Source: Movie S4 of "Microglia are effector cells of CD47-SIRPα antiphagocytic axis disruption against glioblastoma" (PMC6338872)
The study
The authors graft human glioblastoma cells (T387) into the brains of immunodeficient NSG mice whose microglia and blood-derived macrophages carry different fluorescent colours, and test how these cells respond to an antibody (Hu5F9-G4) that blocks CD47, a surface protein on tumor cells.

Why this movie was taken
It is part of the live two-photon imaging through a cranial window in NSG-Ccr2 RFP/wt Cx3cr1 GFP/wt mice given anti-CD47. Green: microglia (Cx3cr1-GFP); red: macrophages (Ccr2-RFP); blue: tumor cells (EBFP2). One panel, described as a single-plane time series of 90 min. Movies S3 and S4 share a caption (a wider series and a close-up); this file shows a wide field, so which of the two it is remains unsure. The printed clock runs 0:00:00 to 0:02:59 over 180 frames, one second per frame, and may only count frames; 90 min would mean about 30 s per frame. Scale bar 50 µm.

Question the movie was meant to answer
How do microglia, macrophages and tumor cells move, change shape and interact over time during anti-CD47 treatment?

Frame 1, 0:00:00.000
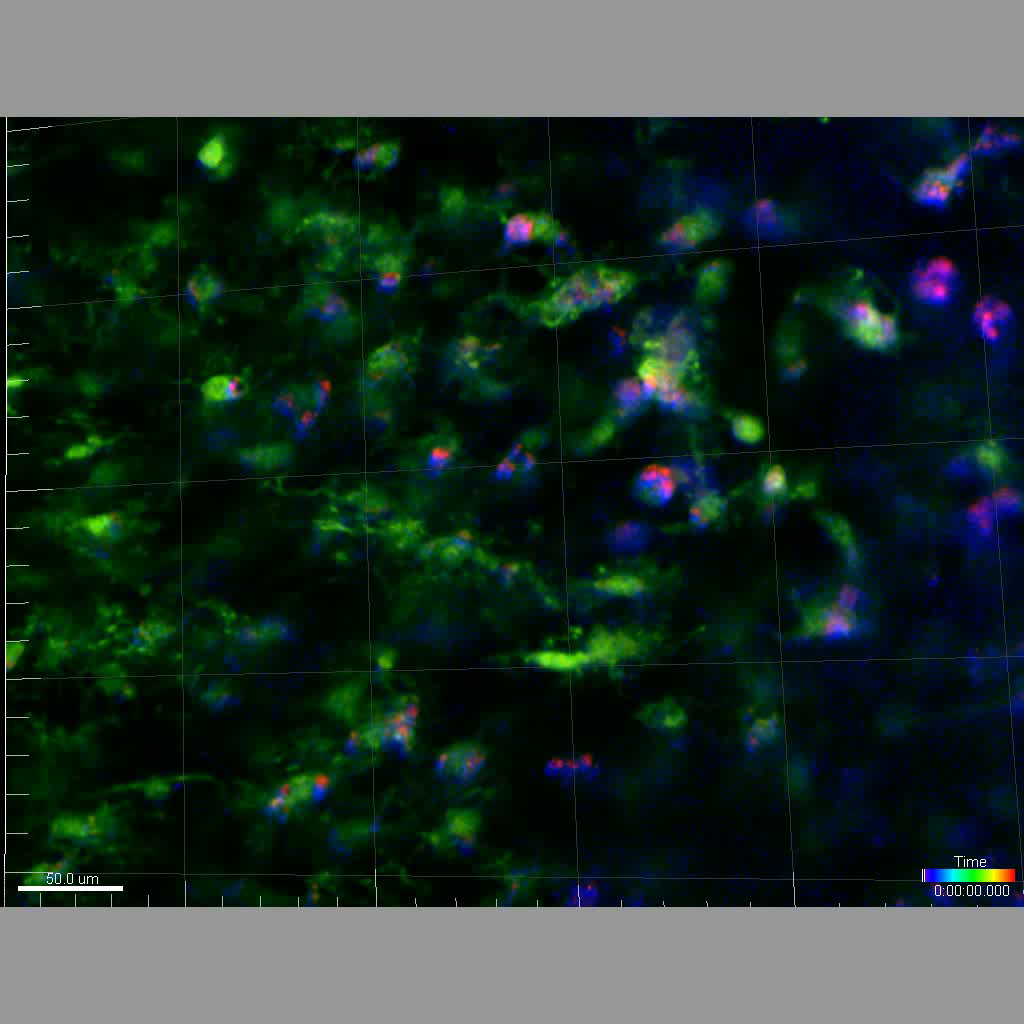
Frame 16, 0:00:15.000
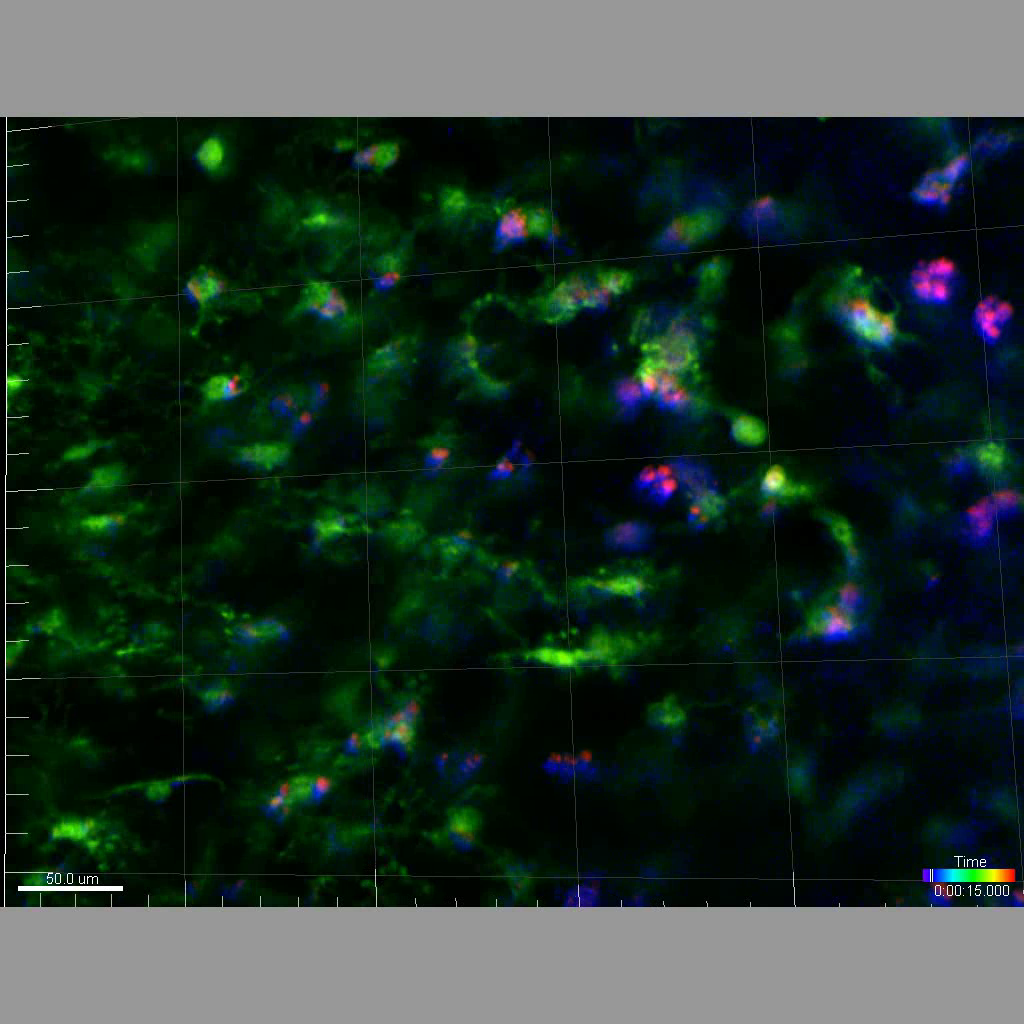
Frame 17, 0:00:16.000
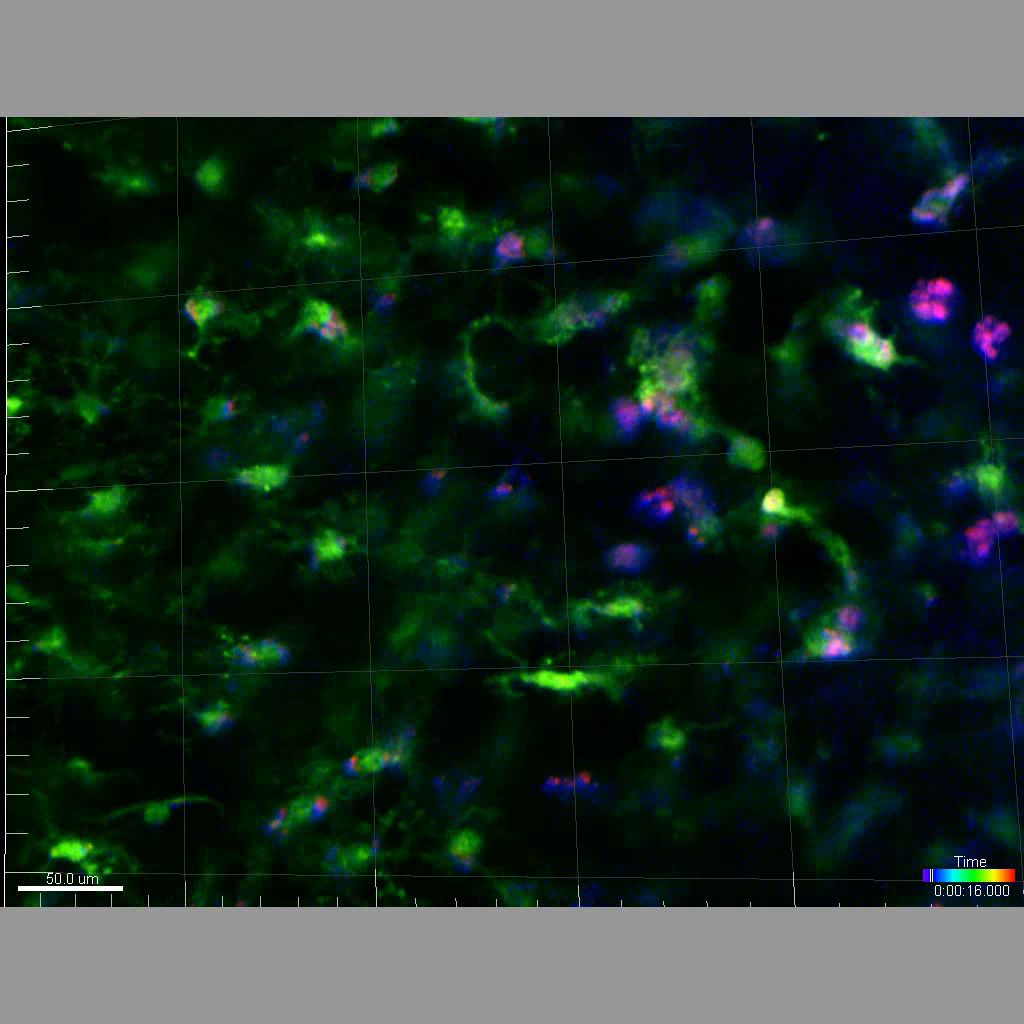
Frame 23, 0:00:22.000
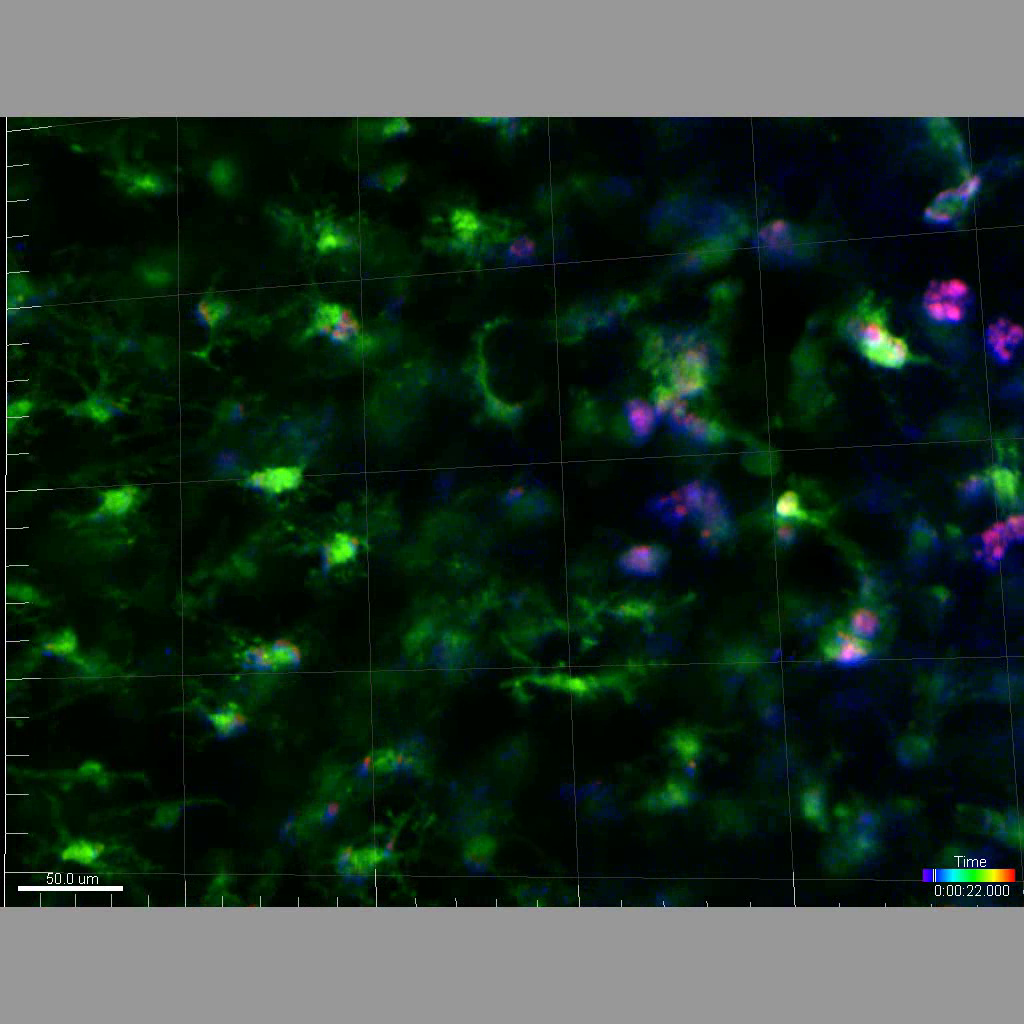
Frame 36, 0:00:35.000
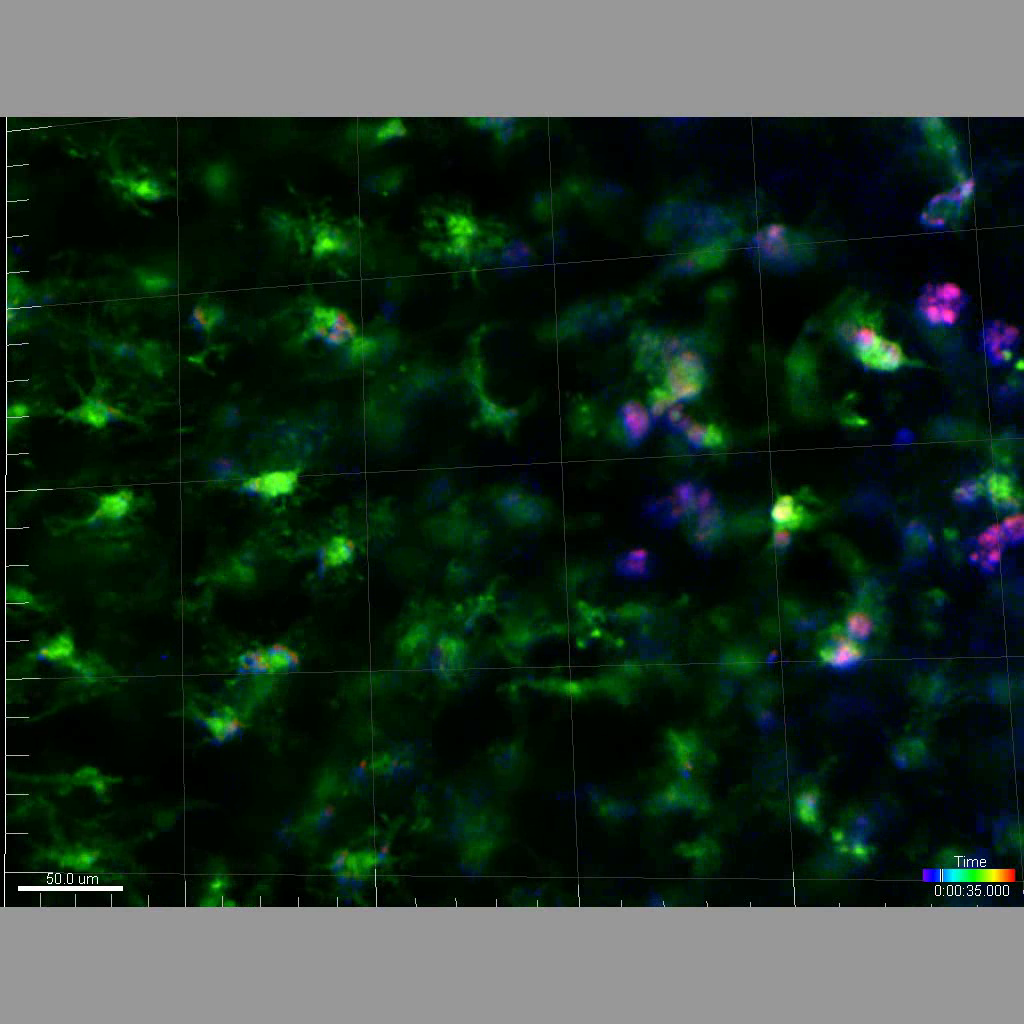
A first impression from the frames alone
The series behaves in large part like a slow scan through depth. Seen: cells enter and leave the section in order, the first, middle and last frames share few recognisable cells, and three single-frame jumps interrupt a gradual drift. RFP and GFP objects return when the drift reverses. The file is described as a 90 min single-plane series. Inference: axial drift, perhaps from tissue swelling or relaxation under the window, or mislabelled z data, could account for much apparent activity. This would change how motility and contact are read.

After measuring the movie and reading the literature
Brain-window movie drifts sideways and probably through depth
In a movie presented as one fixed plane of a treated brain tumour, the imaged slice slides sideways and, most probably, through depth, so most cells that seem to arrive or leave are likely carried in and out of view; another movie labelled as an untreated mouse shows closely matching jolts at the same frames.

Two tests could not be run: depth cannot be calibrated without a reference stack, and no metadata are available. The depth part of this account is inference.

The movie is offered as one optical plane through a treated glioblastoma, from which a viewer would read microglia and macrophages moving among tumour cells. The plane does not stay with the same tissue. The green pattern loses nearly half its similarity in 20 frames after sideways alignment. With any sideways shift allowed, 0.17 remains at 60 frames and 0.13 between the ends. The confocal series S2 keeps 0.85 across an hour; S1 keeps 0.91 at 30 frames but drifts sideways and ends at 0.10. These are not matched controls.

A rosette comes into focus and fades to haze while its neighbours are replaced, as if a section passed through it; this is one structure judged by eye. At several times the field departs from earlier frames and partly returns, which independent migration would not produce. The gains are modest, 0.06 to 0.15. The first reader missed a sideways drift of roughly 80 to 90 micrometres along each axis by summed steps, and all three abrupt jumps contain sideways kicks.

Drift in three dimensions is therefore the best account of this one movie. A mislabelled z-stack remains possible: Methods describe stacks of 100 to 200 one-micrometre steps, and 180 frames fit that as well as 90 minutes. Genuine cell movement may lie within the drift; arrivals and departures alone cannot show it.

A further result concerns the control. S5 is captioned as an untreated mouse. Its change trace follows that of S4 at zero offset (r=0.85), in one of nine pairs compared; the other eight reach at most 0.25. Sideways steps agree when axes are swapped (0.855 and 0.884, null maximum 0.28). I think one acquisition, transposed and cropped, is most likely. Against it: I found no shared cells in three candidate places, the jolt at 36/37 matches poorly, the axes imply different scales, and I tried the swap after seeing the traces. A repeated instrument motion is not excluded. A file-numbering slip would be an innocent cause; the legend of Fig. 5 and the captions already disagree. Nothing here bears on the flow cytometry or survival data.

The passages read mention no drift; other figures were not opened. Axial motion in single-plane imaging is well known (PMC7318612), so this is a known kind of artefact.

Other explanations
1. Mislabelled z-stack, about 17%. FOR: Methods describe 100-200 um stacks in 1 um steps, fitting 180 frames; one-second clock; no return to early frames; S5 goes dark. AGAINST: caption says 90 min; large sideways drift with backward steps. 180 frames at 30 s fits equally. Animal motion during a stack could give similar excursions, and no test here rules it out.
2. Sideways drift alone, about 5%. FOR: it is large. AGAINST: with at least 45% overlap required, registered similarity is still 0.17 at lag 60.
3. Cell migration in a stable plane as the main cause, about 3%. AGAINST: whole-field turnover with partial reversal. Migration of single cells inside the drift is not excluded.
4. Splices or dropped frames: possible for jumps, not for gradual turnover.
5. For the S4/S5 match: a motion of instrument or protocol repeated in two recordings, about 20%; other shared origin or error, about 8%. The first needs repeatable kicks and swapped axes; not excluded. Offset nulls speak against chance.

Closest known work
PMC7318612 (opened in passages), the nearest: axial shifts of several microns in single-plane two-photon imaging of mouse cortex change apparent signals; displacement is estimated against a reference volume. Same: a nominal single plane moves in depth and misleads. Differs: awake mice, synaptic signals, fast micron shifts; not a slow sweep through tumour.
PMC3543396 (not opened, abstract opening only): filtering movement artefacts in intravital two-photon imaging.
PMC6338872 (source, opened in passages): same movies, no drift mentioned there.
Left as new: only the application to these files, and the S4/S5 motion match, which I did not find reported in three searches.

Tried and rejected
- Locating S5 inside S4: 5 searches and a repeat with separate axis scales, none convincing. Best transposed score 14.5 against 7.7 to 9.3 with mis-paired frames, but 0 of 3 candidate places match by eye; shared motion itself could raise the score.
- Undetrended trace comparison: no match (r -0.05).
- Same-axis jitter: no clear match (y 0.05, x 0.35). The axis swap was chosen after seeing the traces.
- First similarity matrix allowed only about 11 um of shift and mixed sideways with depth; redone in a check. In S5 the unrestricted version is noisy: up to 0.55 beyond lag 60, partly from its small, dark late field, so long-lag loss there is less firm.
- S4/S5 reversal times: by my count 6 of the 9 largest in S4 fall within two frames of one in S5; 3 do not, including 133.
- Correction: my first submission called S3 and S5 monotone. S5 is not; S3 was not tested for reversals.
- Checks gave no result. Frame count as proof of a z-stack: rejected.

